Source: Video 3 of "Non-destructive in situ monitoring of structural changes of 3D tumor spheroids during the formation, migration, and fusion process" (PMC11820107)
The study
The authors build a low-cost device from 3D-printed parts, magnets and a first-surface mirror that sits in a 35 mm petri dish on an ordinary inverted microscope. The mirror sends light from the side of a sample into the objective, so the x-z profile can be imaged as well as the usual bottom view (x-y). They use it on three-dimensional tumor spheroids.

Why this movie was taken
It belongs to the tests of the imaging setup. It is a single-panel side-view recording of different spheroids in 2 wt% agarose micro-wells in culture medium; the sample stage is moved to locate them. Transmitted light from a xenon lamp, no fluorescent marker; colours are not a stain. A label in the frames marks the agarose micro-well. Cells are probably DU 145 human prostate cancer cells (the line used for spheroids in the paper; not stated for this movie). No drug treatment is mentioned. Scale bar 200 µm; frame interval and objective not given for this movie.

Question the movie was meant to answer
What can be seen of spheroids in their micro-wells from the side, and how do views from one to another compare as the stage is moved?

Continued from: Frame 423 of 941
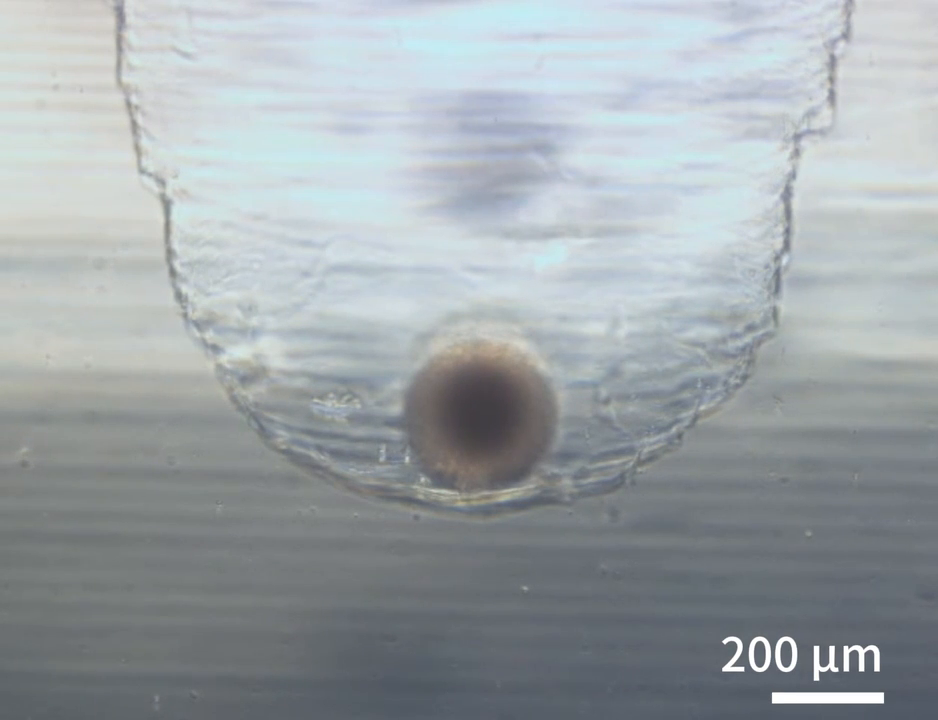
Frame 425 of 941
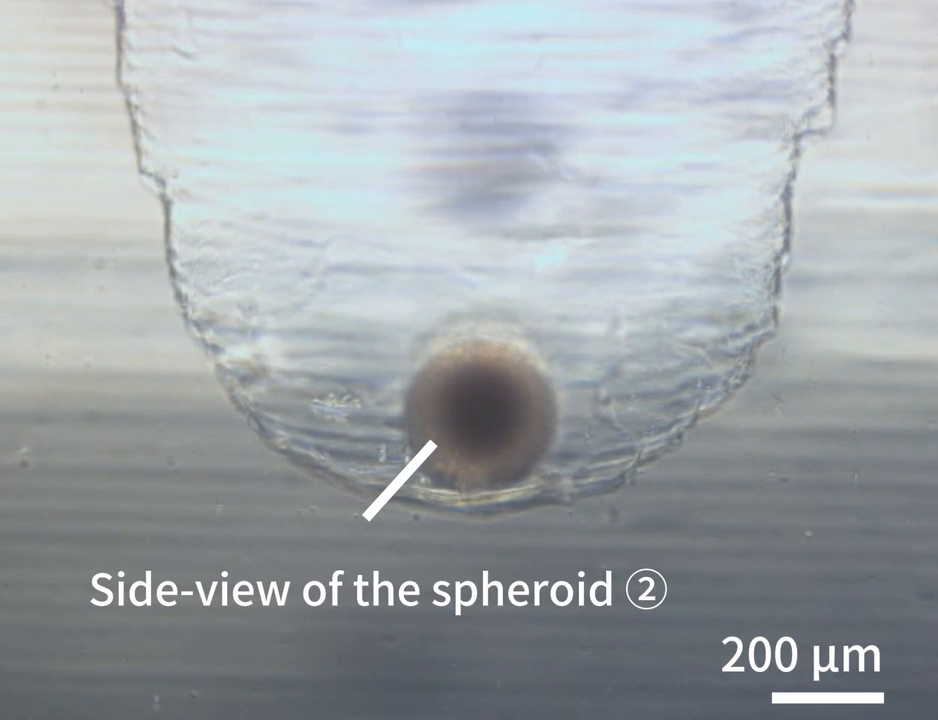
The second tumor spheroid does not change over these two frames: its outline, pale cap and seat on the well floor are all as before. The new label, "Side-view of the spheroid ②", confirms the orientation and that this is a separate aggregate; by numbering it second, it also implies that the first spheroid was shown from the side. Its roughly 270 µm vertical extent is therefore height, nearly matching its width, although the true upper edge may lie within the unfocused pale cap.

That height says something about how far assembly has gone. In this study's side-view recording of DU 145 cells, the cells begin as a bed along the well floor and the aggregate is still wider than tall at 72-80 h, so a near-spherical profile suggests that cohesion has rounded this one further. It is not a matter of resisting weight: an aggregate this small weighs very little in medium, and tissue surface tensions of several mN/m or more, measured in other aggregates (PMC9468677), are far more than enough to keep it round. The narrow, footless base is the better evidence that these cells favour one another over agarose.

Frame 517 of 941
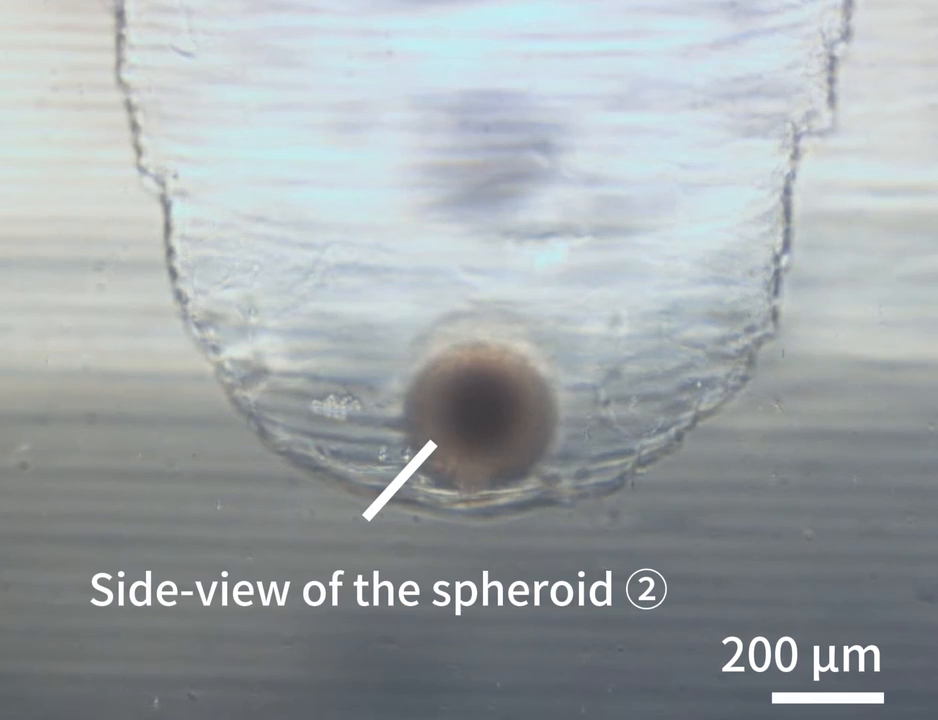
The second spheroid stays at mechanical rest. Its profile remains about 270 µm wide and nearly as tall, its base shows no spreading foot, and its dark core and pale cap persist, so no growth, compaction or rolling is detectable here.

A small focus shift softens parts of the well wall but resolves a cluster beside the spheroid, about 85 µm across, into bright, rounded grains. The cluster was already there when this spheroid first came to rest in view, and it keeps its place, so these cells or particles were not shed during this interval. The grains could be dead or unincorporated cells left from aggregation, which often persist around spheroids, or bubbles or debris in the gel; without a viability marker they cannot be identified. The cluster appears above the floor in profile, yet neither sinks nor drifts, so it is probably resting on the curved wall nearer or farther than the spheroid, or embedded in the agarose.

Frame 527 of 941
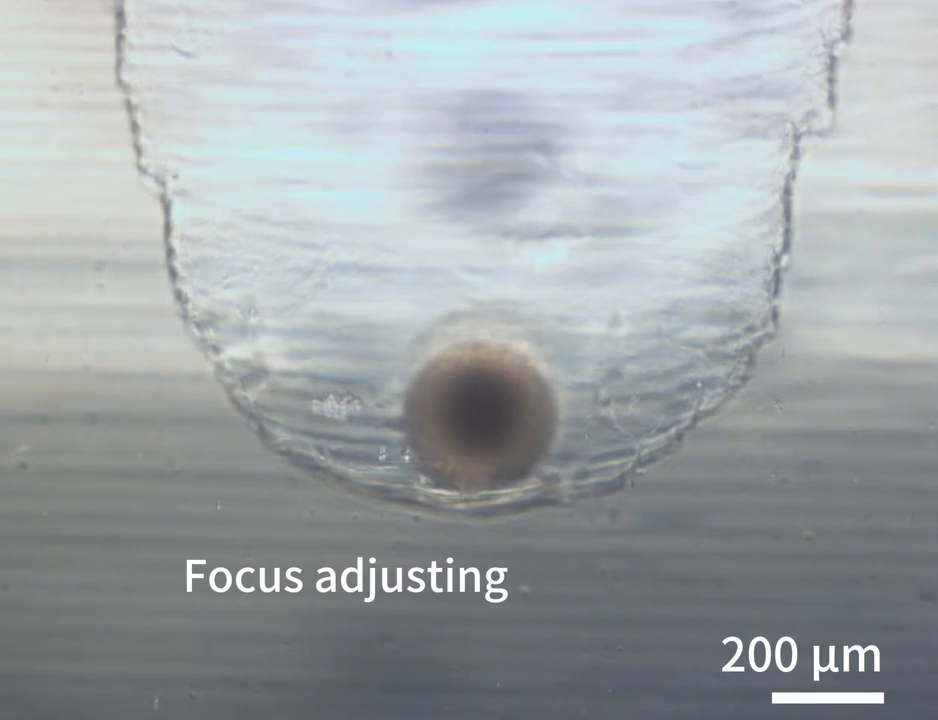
The second spheroid does not visibly change over these ten frames: it keeps its width of about 270 µm, dark core, pale cap and seat on the well floor, and the granular cluster beside it stays put too. With the pointer gone, its lower flank can be seen curving continuously inward to the floor without a spreading foot, which supports weak cell-agarose adhesion, although overlapping wall lines still blur the contact itself.

A few separate bright grains near the base, each roughly 15-20 µm across, are about the size of single rounded cells. They were partly visible before and do not move, so they are not newly shed; they may be cells that never joined the aggregate, or debris.

The new "Focus adjusting" label matters for what follows: the spheroid's margin is softer than parts of the well wall, so any coming change in rim sharpness or core darkness could be optical rather than compaction or loosening of the cells.

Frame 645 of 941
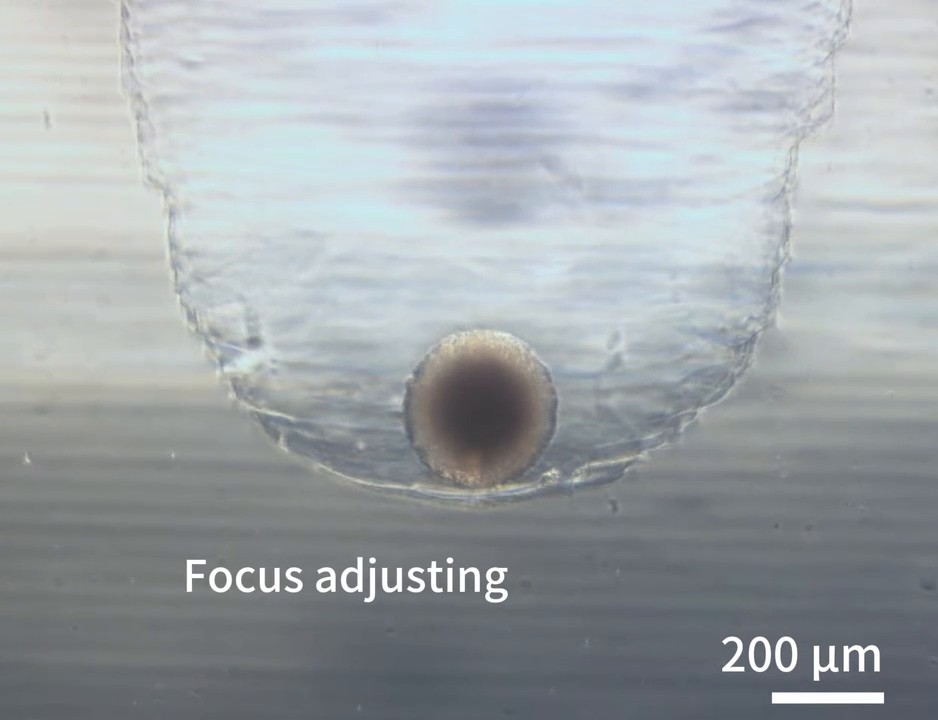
The second spheroid is almost certainly unchanged, while focus moves gradually onto its widest profile and makes its surface cells readable. Its margin sharpens into fine bumps, probably individual domed cells, so cells bound into a round aggregate still bulge at the surface, as in the first spheroid. The spheroid is about 275-280 µm in both width and height, and its base curves in to a narrow contact with no spreading foot, strengthening the case for weak adhesion to agarose.

The pale cap shrinks smoothly into the upper rim as focus improves, so it was mostly the defocused rim, and loose cells are no longer needed to explain it. The granular cluster and the grains near it blur away without moving, which places them at another depth rather than against this profile, while a small bright clump on the opposite side of the base sharpens and so probably lies close to the spheroid's own depth. The identity of both remains unknown. The dark core looks broader and better defined, but this tracks focus and is no evidence of compaction or necrosis.

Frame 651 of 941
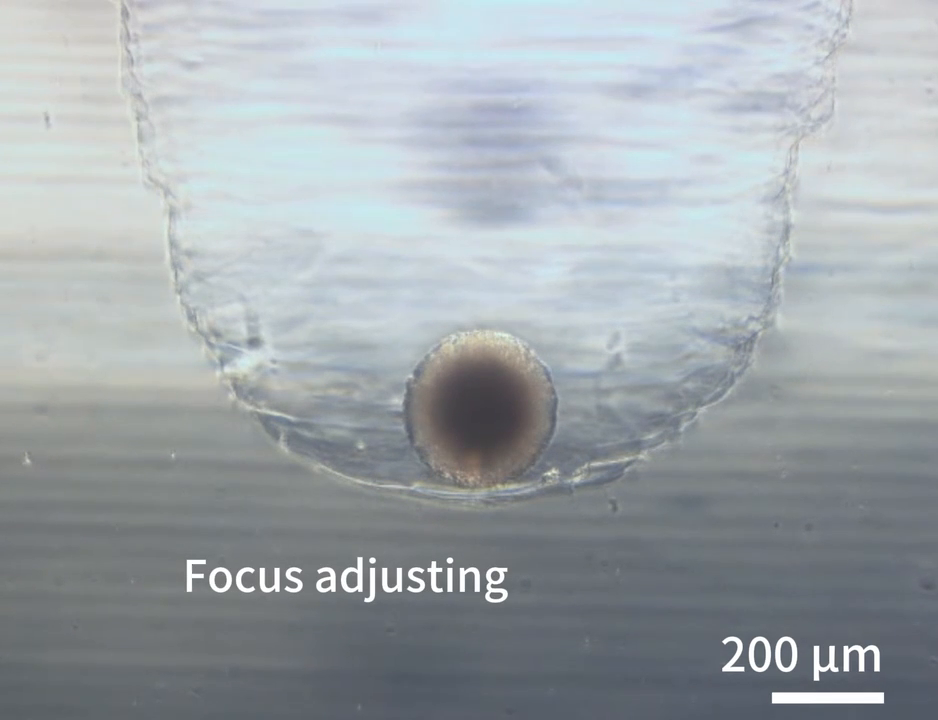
The second spheroid does not visibly change over these six frames. Its bumpy margin, dark core and narrow seat on the well floor all stay put, and the core no longer appears to broaden now that focus has nearly settled. This supports reading the earlier broadening as optical rather than compaction.

With the profile steady, the paler shell is seen to be grainy near the top, at about the scale expected for cells or their surfaces, and it darkens gradually inward with no sharp boundary. A packed aggregate would look like this simply because light crosses and scatters from more cells toward the centre, so the shell should not be read as a separate proliferating layer.

The small bright clump beside the base stays sharp and still, so it probably lies close to this depth. It could be unincorporated cells, debris or rough agarose.

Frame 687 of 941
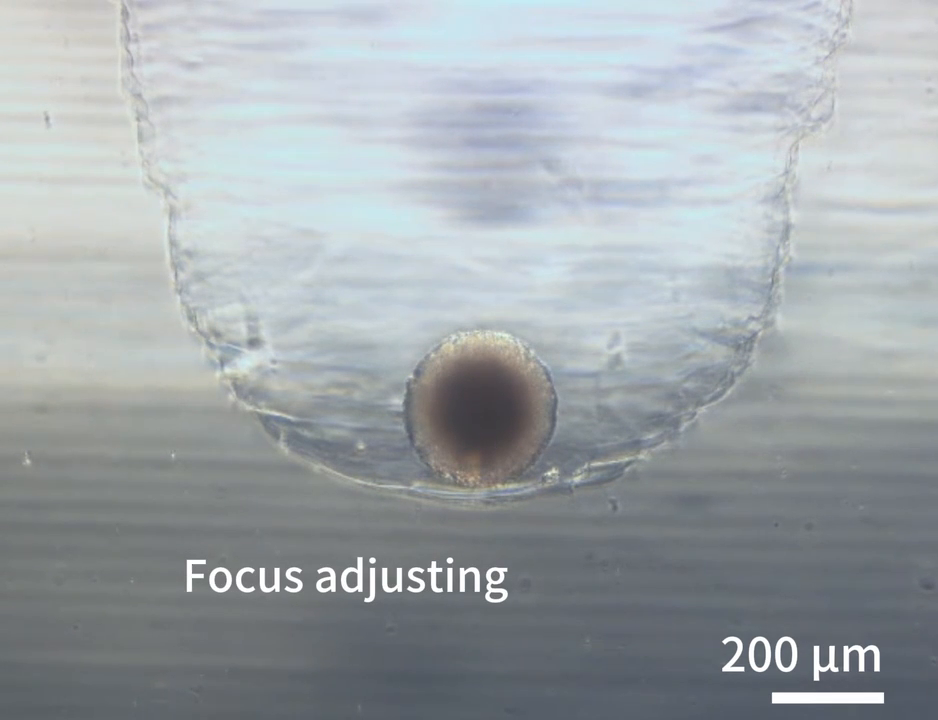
The second spheroid remains at mechanical rest through this interval. It is still about 275-280 µm in both height and width, its surface bumps keep their positions around the margin, and no cells loosen or spread onto the agarose. Because the same bumps can be followed, rolling or blebbing large enough to see is unlikely here, though slow cell rearrangement inside the aggregate would stay hidden.

The radius of about 140 µm matters for physiology: in other spheroids, oxygen typically falls steeply over 100-200 µm of respiring tissue, and necrotic cores usually appear at larger diameters, often 400-500 µm. Inner cells here may therefore be short of oxygen without having died, but the unchanged dark core cannot test this.

A small, warmer-toned paler patch low in the spheroid also persists. It is probably light redirected near the curved floor, though locally looser packing is possible; it gives no evidence of a distinct cell population.

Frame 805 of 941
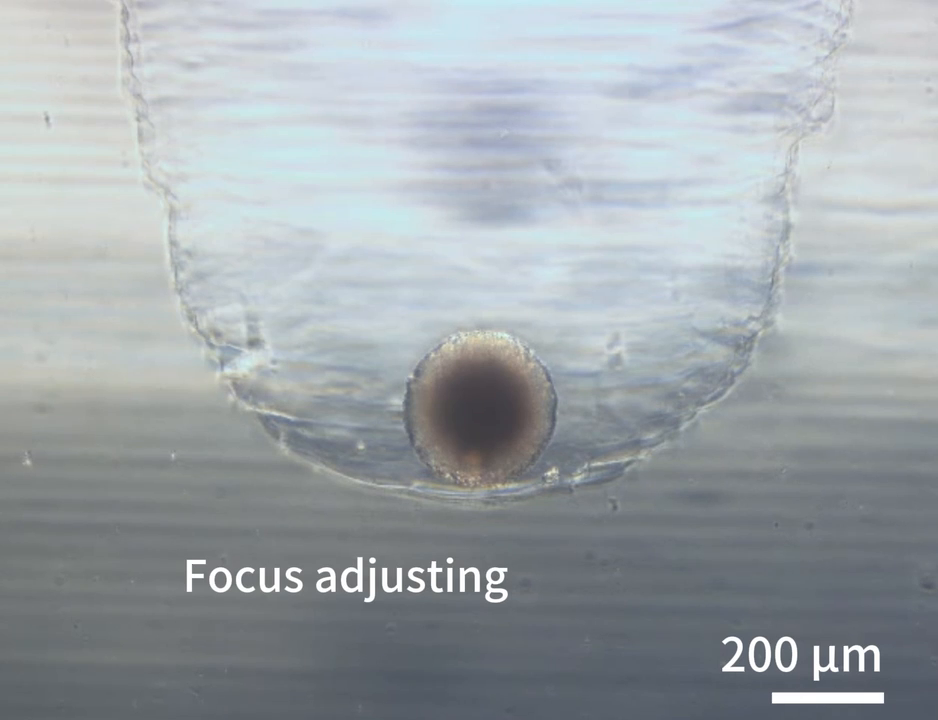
The second spheroid remains at mechanical rest: it keeps its 275-280 µm height and width, its bumpy margin and its narrow seat on the floor, and the grains beside the base stay put. No rolling, spreading or shedding is detectable, so the cells' mutual adhesion and the aggregate's small weight remain balanced.

The medium above it does show one small event. A faint, elongated speck, roughly 25 µm long, is first seen at the upper limit of the view near the start of this interval and drifts about 40 µm toward the well floor and about 20 µm sideways while the spheroid and walls hold still. A cell fragment or debris settling under gravity is likely, but the oblique path suggests that weak convection also carries it. A blurred patch seen against the gel drifts meanwhile in the opposite sideways direction and slightly upward, which also points to slow movement in the surrounding fluid. The speck's motion is independent of the stage and fits a fluid-filled well in which loose material can reach the spheroid. Because it approaches from above, it gives no evidence that the spheroid is losing cells.

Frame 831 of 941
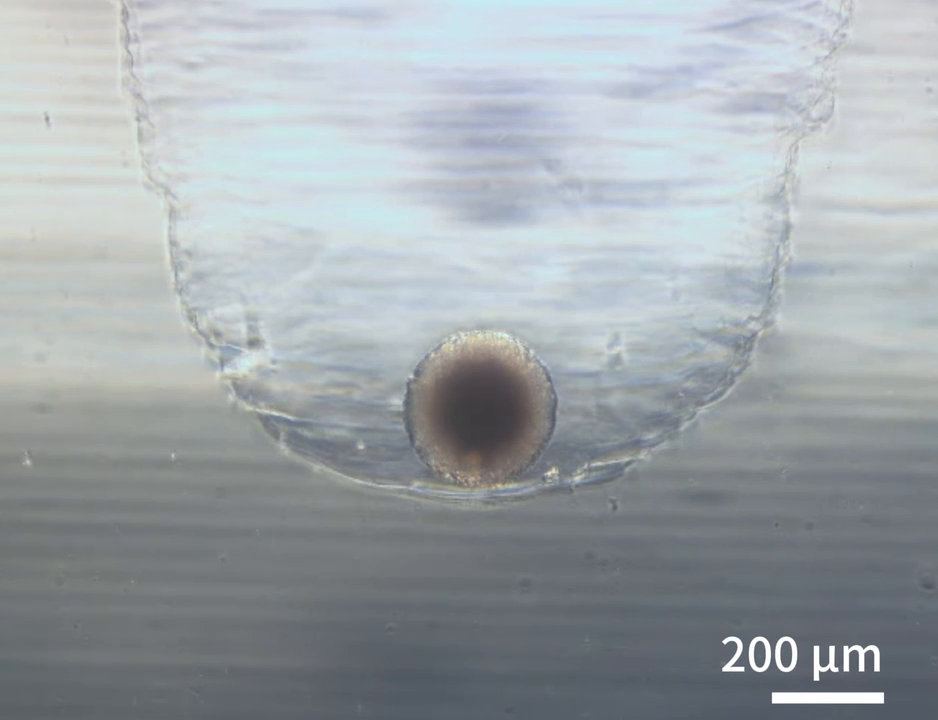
The second spheroid does not visibly change over these 26 frames. It stays about 275-280 µm in height and width, its surface bumps and narrow seat hold their places, and the grains beside the base do not move, so there is still no sign of spreading, shedding or rolling.

With the label gone, the agarose beneath the spheroid can be seen to hold only scattered small specks, with no chain or cluster of cells leading down from the contact. Tumor cells therefore show no invasion below the floor in this plane, as expected for a gel whose pores are far smaller than a cell and which mammalian cells cannot digest. Oxygen and glucose diffuse readily through dilute agarose in general, so the underside is probably supplied partly through the gel as well as from the medium. The dark core, unchanged here, cannot show how well that supply reaches the inner cells.

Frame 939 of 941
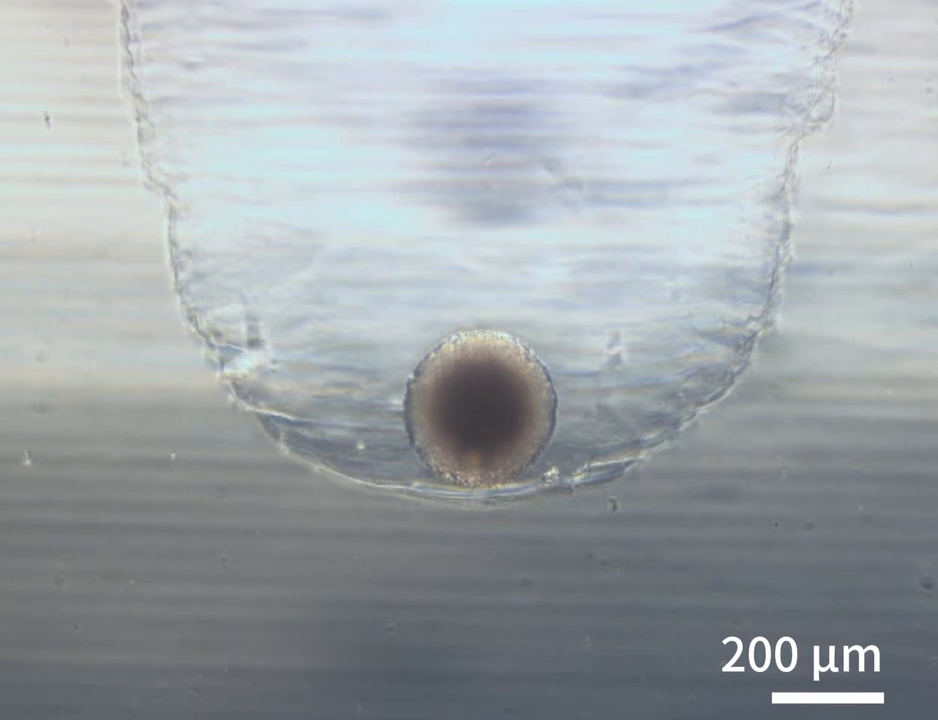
The second spheroid ends the recording at mechanical rest. Its height and width stay at about 275-280 µm, the same surface bumps can be followed around its margin, and its narrow seat, dark core and neighbouring grains do not change. The cells therefore show no detectable spreading, shedding or rolling, but with no frame interval given, slow growth or internal rearrangement cannot be excluded.

The faint speck in the medium above moves about 30 µm lower and continues sideways, while the spheroid and walls stay still. That fits debris or a cell fragment sinking in slowly moving medium, since settling alone in still fluid would carry most particles nearly straight down.

Across the movie, two separate spheroids share nearly the same diameter, height, bumpy margin and seat at the bottom of a U-shaped well. This probably reflects similar cell numbers and cohesion on non-adhesive agarose. Two aggregates cannot establish how variable the culture is, and without markers, viability and oxygen supply in either core remain unknown.

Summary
Tumor cells, probably DU 145, had already assembled into compact spheroids before filming. Cells that cannot grip agarose settle to the lowest point of a U-shaped well and, in other systems, are drawn together by cadherin adhesion and the actin cytoskeleton. Times are frame numbers, since no interval is given.

The first spheroid, about 280 µm across and nearly as tall, stayed at rest through frame 163. By frame 211 the platform had carried it and its well about 0.9 mm, and they then left the field. The next well entered at about frame 243, its spheroid was plain by frame 273, and it came to rest in view by frame 325. It moved about 80 µm with its well near frame 355, then stayed seated to frame 939. Focusing, labelled from about frame 519 and nearly settled by frame 645, sharpened its bumpy margin and showed it to be about 275-280 µm in both height and width.

Neither spheroid visibly spread, shed cells or invaded the gel. All large displacements were transport, the sudden fading and doubling in transit were video ghosts, and the second spheroid's apparent changes were optical. Growth and slow internal rearrangement remain untested.

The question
The movie largely answers this. Side view shows each spheroid's height, rounded profile, seat without a spreading foot, pale shell and dark centre, together with the well's curved floor; frames 1, 645 and 939 show these best. Frames 1-163 show the first spheroid, frames 171-325 the travel, and frames 325-939 the second. The two match closely in diameter, height, bumpy margin and position, but the second needed refocusing before its rim was comparable, so frame 939 rather than frame 363 should be compared with frame 1. The "Bottom-view" label at frame 57 is probably a mistake: the wall is an upward-opening U with gel beneath, whereas a true bottom view in this study shows closed rings around the spheroid. Two spheroids cannot show culture variability, and viability is not visible.

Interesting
1. A warm, paler patch lies low in both spheroids, near the floor (frames 1, 163, 645, 939). It could mean looser packing or altered cells where exchange with medium is restricted, but light redirected by the curved floor is likelier. Confidence in a biological cause is low. Rotating a spheroid, then sectioning it with its orientation marked, would separate these.

2. Both spheroids are nearly as tall as wide and finely bumpy, probably from domed surface cells. DU 145 aggregates in this study's formation movie are still wider than tall at 72-80 h, so these may be further rounded without a fully smoothed surface. Confidence is moderate, because age and cell number are not given. Actin and E-cadherin staining, with myosin inhibition, would test whether tension and adhesion set the shape and relief.

3. A granular cluster lies beside the second spheroid (clearest near frame 507), with a separate clump at its base (frame 939), and a speck higher in the well drifts obliquely downward by about 80 µm (frames 687-939). They could be unincorporated or dying cells, or debris; confidence is low. Viability and nuclear dyes would identify them, and tracking several particles with a known frame interval would separate settling from convection.

